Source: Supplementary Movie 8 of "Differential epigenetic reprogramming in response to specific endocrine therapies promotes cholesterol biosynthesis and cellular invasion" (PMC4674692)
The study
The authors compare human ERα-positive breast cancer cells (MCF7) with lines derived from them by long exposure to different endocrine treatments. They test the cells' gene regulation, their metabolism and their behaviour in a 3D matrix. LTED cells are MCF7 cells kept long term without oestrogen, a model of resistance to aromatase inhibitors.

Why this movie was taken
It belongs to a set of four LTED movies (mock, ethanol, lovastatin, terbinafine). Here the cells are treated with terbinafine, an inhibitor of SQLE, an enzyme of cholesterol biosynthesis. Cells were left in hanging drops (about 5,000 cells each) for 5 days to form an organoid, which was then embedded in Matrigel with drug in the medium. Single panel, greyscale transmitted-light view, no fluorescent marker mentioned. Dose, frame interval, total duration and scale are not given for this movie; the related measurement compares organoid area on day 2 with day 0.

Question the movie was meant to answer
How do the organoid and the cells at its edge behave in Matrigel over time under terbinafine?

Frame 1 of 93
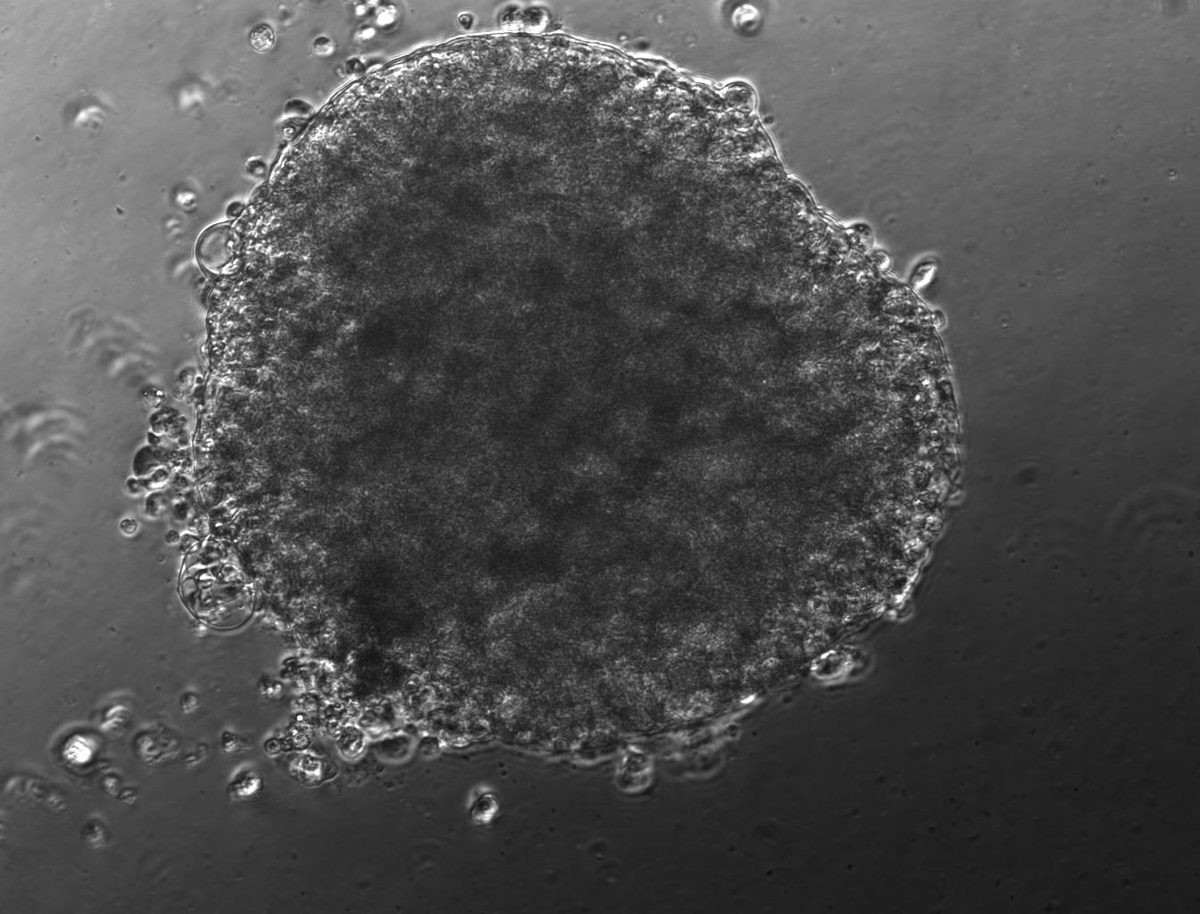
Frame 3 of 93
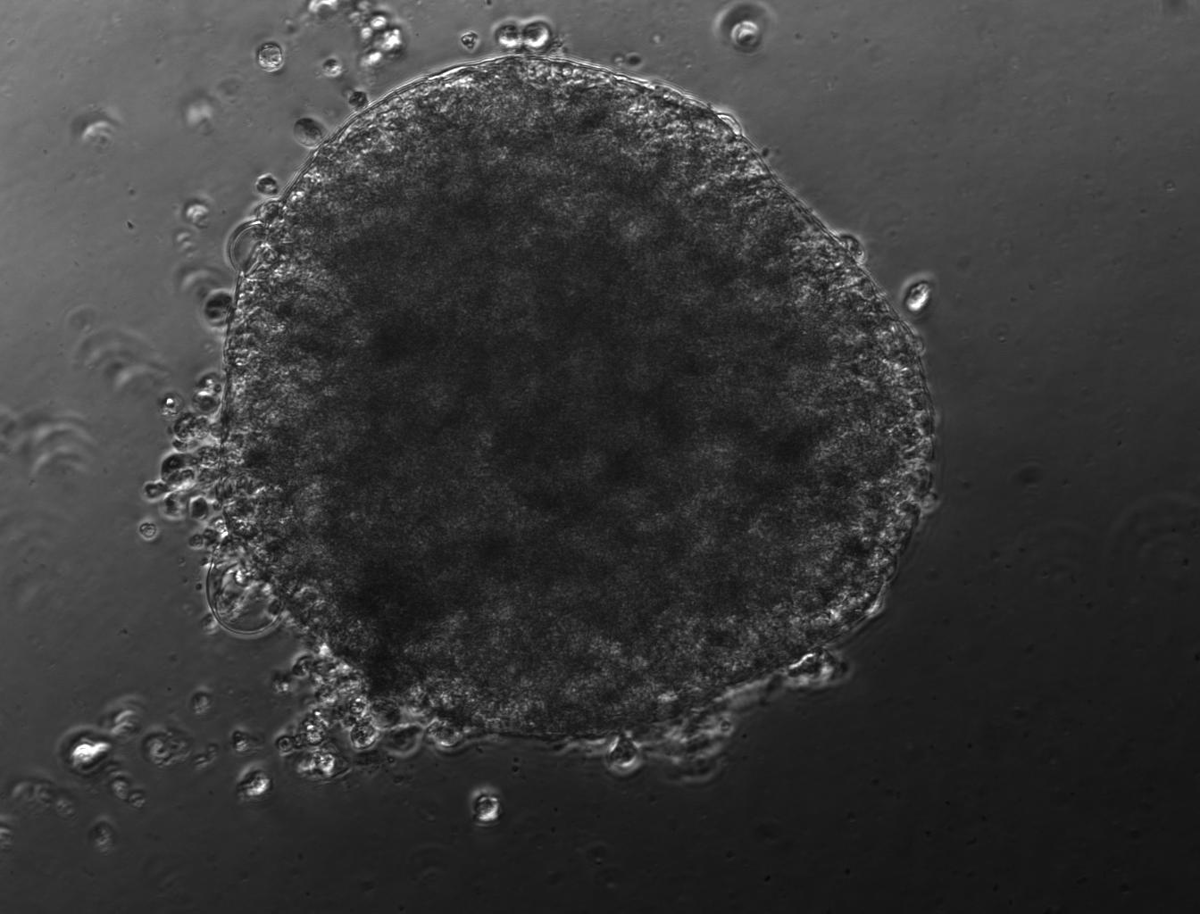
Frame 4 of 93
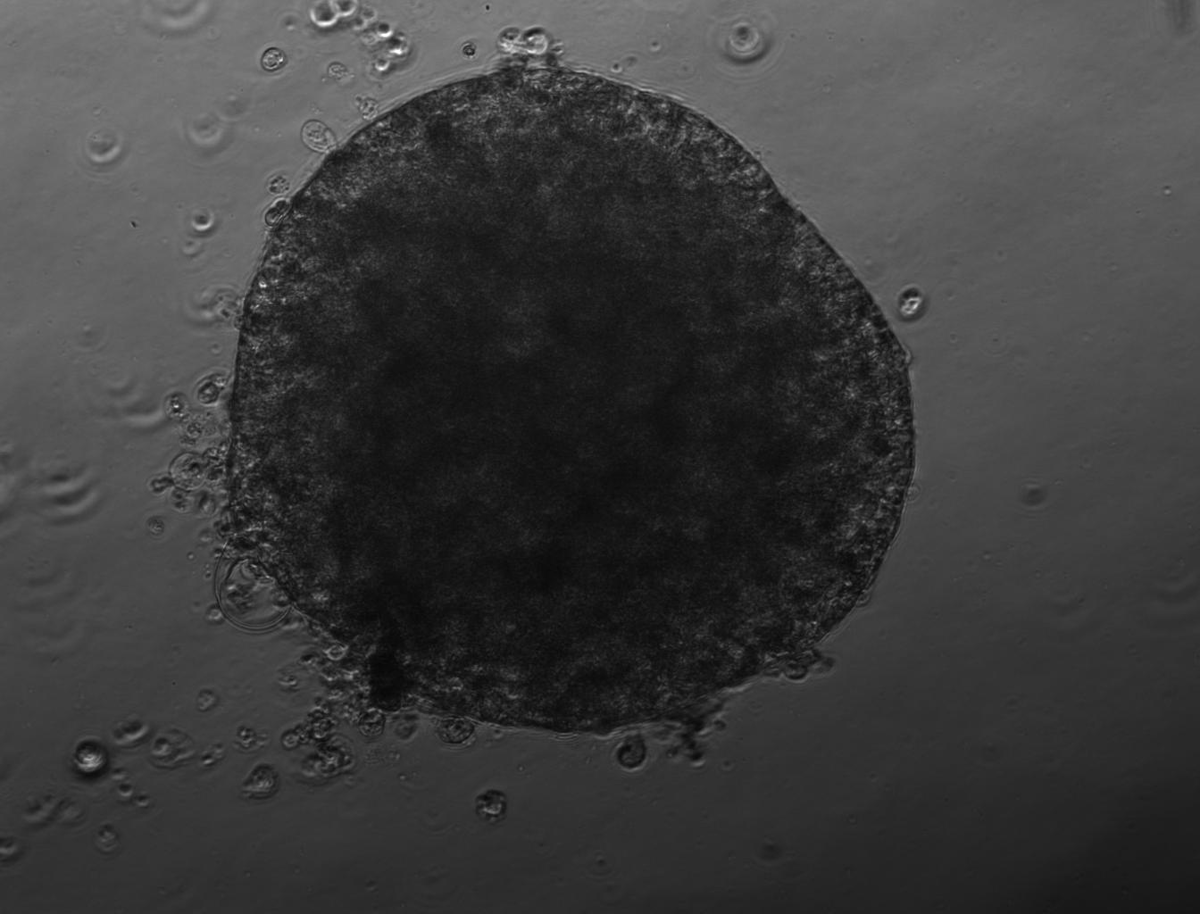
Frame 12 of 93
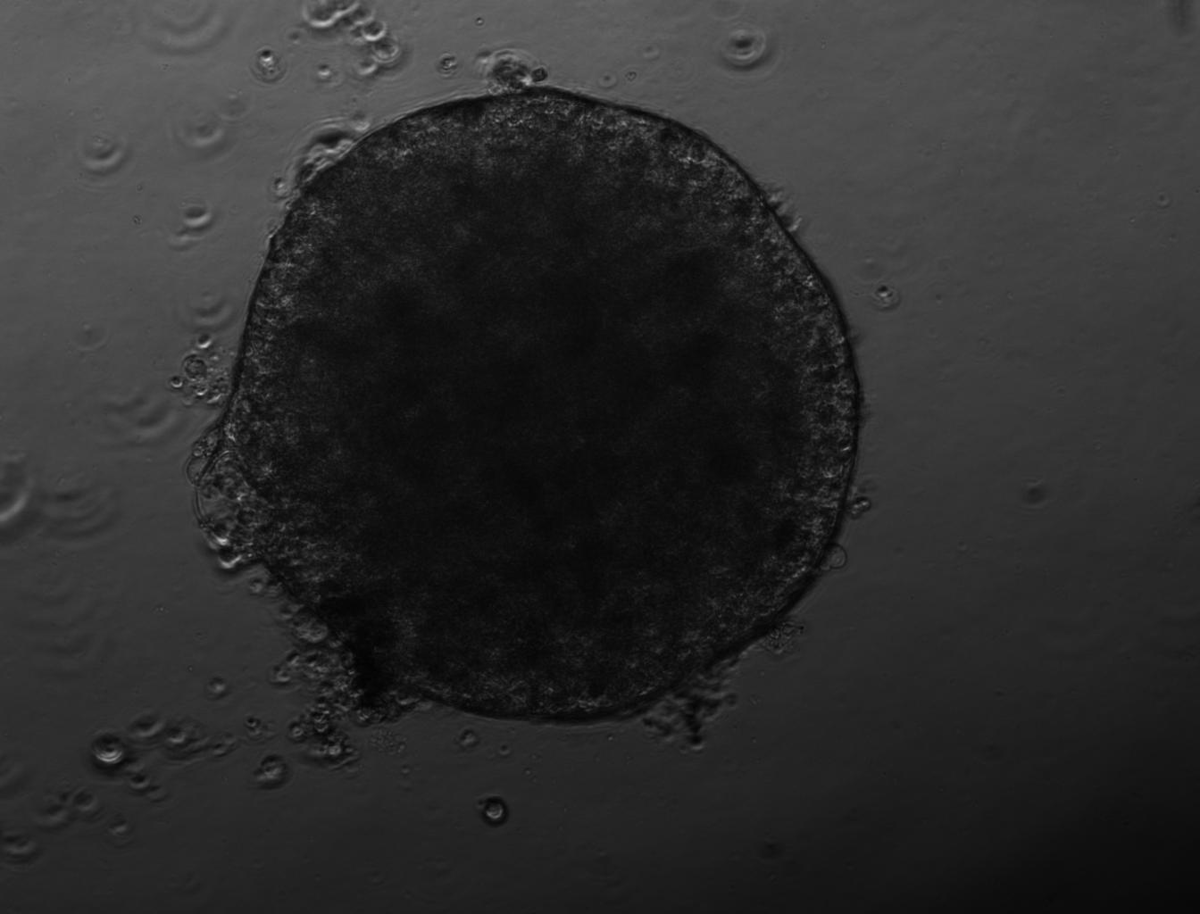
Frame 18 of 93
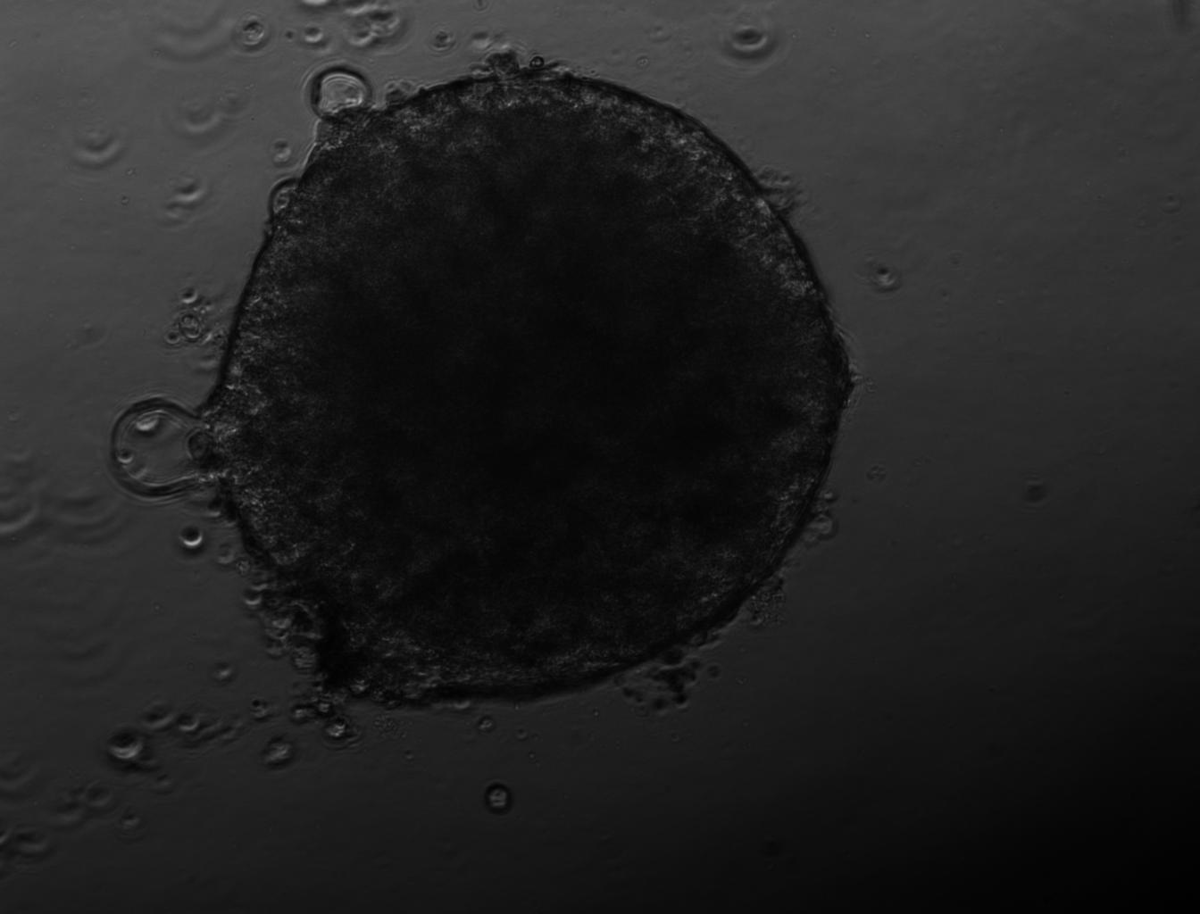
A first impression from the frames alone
The spreading organoid seems to regain its pre-compaction shape and stalls near its original footprint. Seen: frame 1 shows a concave shoulder above a lateral apex. Compaction erases both, and the outline is nearly round by frames 8 to 14. The first breakout (frames 18 to 30) comes on the former apex side. From about frame 35 a persistent notch forms close to where the first concavity was. Final lateral width is close to the starting width, and area is flat from about frame 74. Inference: the gel may have set around the uncompacted organoid, so early spreading could partly refill a softened, strained or fluid-filled mould, with real invasion needed only beyond it. Retraction fibres or local differences in surface cells could also store the shape. Against a simple empty mould, loose cells near the rim were partly drawn inward, so gel and organoid stayed coupled. If true, day 2 over day 0 area would partly measure re-expansion and not invasion.

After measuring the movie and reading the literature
Shrink-and-regrow organoids: shape memory not established
Breast cancer cell balls shrink and round up just after being placed in gel and then spread out again, but across four matched movies the regrown outline is no closer to the starting one than chance allows, so the idea that they refill a mould is not supported.

What is missing comes first. Whether gel stayed in contact with the rim needs beads or dextran, and whether the mould matters needs organoids compacted before embedding. Neither exists here, and each condition has one organoid.

The first reader saw an organoid that rounds up and then seems to grow back into its first outline. The rounding is real: nearly a third of the area goes within 10 to 18 frames, and compaction occurs in 5 of 5 LTED movies. A 26 px concavity vanishes, then a notch reopens about 20 px from the same place, and the right-hand breakout is on the old apex side.

The larger claim fails its main test. I measured how much of the frame-1 shape is gained after the minimum and compared it with the same shape at every rotation. By the end, 0 of 5 movies gain it above chance; when area returns to its starting value, again 0 of 5. For the four matched movies together p is 0.70 and 0.81. In this movie the gains are -0.01 and -0.07. Counting every notch, matches with initial notches reach at best 4 of 5 (p 0.12).

Some results lean the other way. Frame 30 has r 0.52 (p 0.01) and frame 50 has r 0.46 (p 0.05), uncorrected for many time points. Ethanol re-elongates towards its first shape and loses it again. Lovastatin has 5 of 5 notches near initial ones at frame 62 (p 0.12). Weak, local or passing memory is therefore not excluded. Mock points the opposite way.

The organoid does not stop at its old width: 840 px at frame 1, 848 at frame 50, 912 at frame 90. Growth does flatten after frame 74, and the part below y=250 ends at 1.0 of its first area, but the top is out of view.

Eleven objects in the gel tended to move inward with the rim, which speaks against a wholly empty cavity but not against a partial gap.

I favour ordinary rounding followed by patchy spreading; the cause of rounding is inferred. Compaction before invasion is already described, as is inward pull on the matrix.

One caution survives. The paper gives a day 2 over day 0 area of 1.0 for terbinafine and calls it arrest. In this movie contraction to 0.69 is followed by at least 1.6-fold visible regrowth. From the minimum, increases are 1.64 terbinafine, 1.59 lovastatin, 1.73 ethanol and 1.97 mock, one clipped organoid each. The published day-0 stills look compact, so whether this affects the published ratios is unknown.

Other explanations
1. Empty or fluid-filled mould, refilled early (about 7%). For: notch position, early right-hand breakout. Against: inward-moving gel objects; no gain of first shape in 5 of 5 movies; no stop in width at the old edge. A partial gap is not excluded: close objects often moved less than the rim (23 vs 104, 41 vs 67, 44 vs 62 px), though elastic decay with distance would do the same. Contact was not tested.
2. Strained gel, or fibres or residue left by the retreating rim, guide regrowth locally (about 13%). For: a marker by the shoulder moves in and later out; ethanol re-elongation; lovastatin notches. Against: no notch test reaches p below 0.12 in any movie, and mock is opposed. Not excluded.
3. Residual shape never erased. For: shape r 0.55 here at the minimum and 0.9 or above in untreated LTED up to frame 42, falling to about 0.5 at the end. Probably part of any match, and included in the best explanation.
4. Drift or focus artefact makes the notch coincidence (about 5%). The centroid moves about 50 px up by frame 26, while a distant object moves 7 px vertically and 25 px sideways by frame 36. Lab-frame matching is blurred by this; other objects moved much more.
The remainder is unassigned.

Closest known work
PMC13768457 (opened), nearest: MDA-MB-231 spheroids in basement membrane extract. Same: irregular peripheral aggregates (9 of 29 spheroids) compact before invasion in regions where protrusions follow, and matrix landmarks move inward. Differs: local aggregates, another cell line, no test of a regained outline in the passages read.
PMC11069407 (opened): glioblastoma spheroids in collagen; surface tension contracts the spheroid and gel moves inward before migration. No regrowth into an old shape in the passages read.
PMC4791242 (opened): fibrosarcoma spheroids pull on collagen before invasion. No shape memory in the passages read.
PMC7192581 and PMC11681046 (abstracts only): spheroid contractility from matrix deformation; invasion metrics less sensitive to initial size.
Left as new: only that this set of LTED movies contracts before spreading, which affects the baseline. No paper claiming regrowth into a pre-compaction mould was found.

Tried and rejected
- Texture-threshold masks joined debris to the organoid; replaced by polar outlines.
- Mock frames 2-6: a dark moving object, probably a meniscus or bubble, covers the organoid. They were dropped; they remain in the a check and 39 listings but are not the frames compared.
- Last frames of ethanol and lovastatin look like frame 1 shown again and were removed; left in, they would give a false return.
- Final area as a full measure: rejected, because the frame edge cuts the organoid.
- Lab-frame correlation alone: rejected because organoids move; self-centred run as well.
- Marker tracking in ethanol and lovastatin was mixed, and many untreated points lay on the rim halo, so only the main movie is used.
- My earlier statement that lovastatin notches form away from initial concavities was wrong by count and is withdrawn.

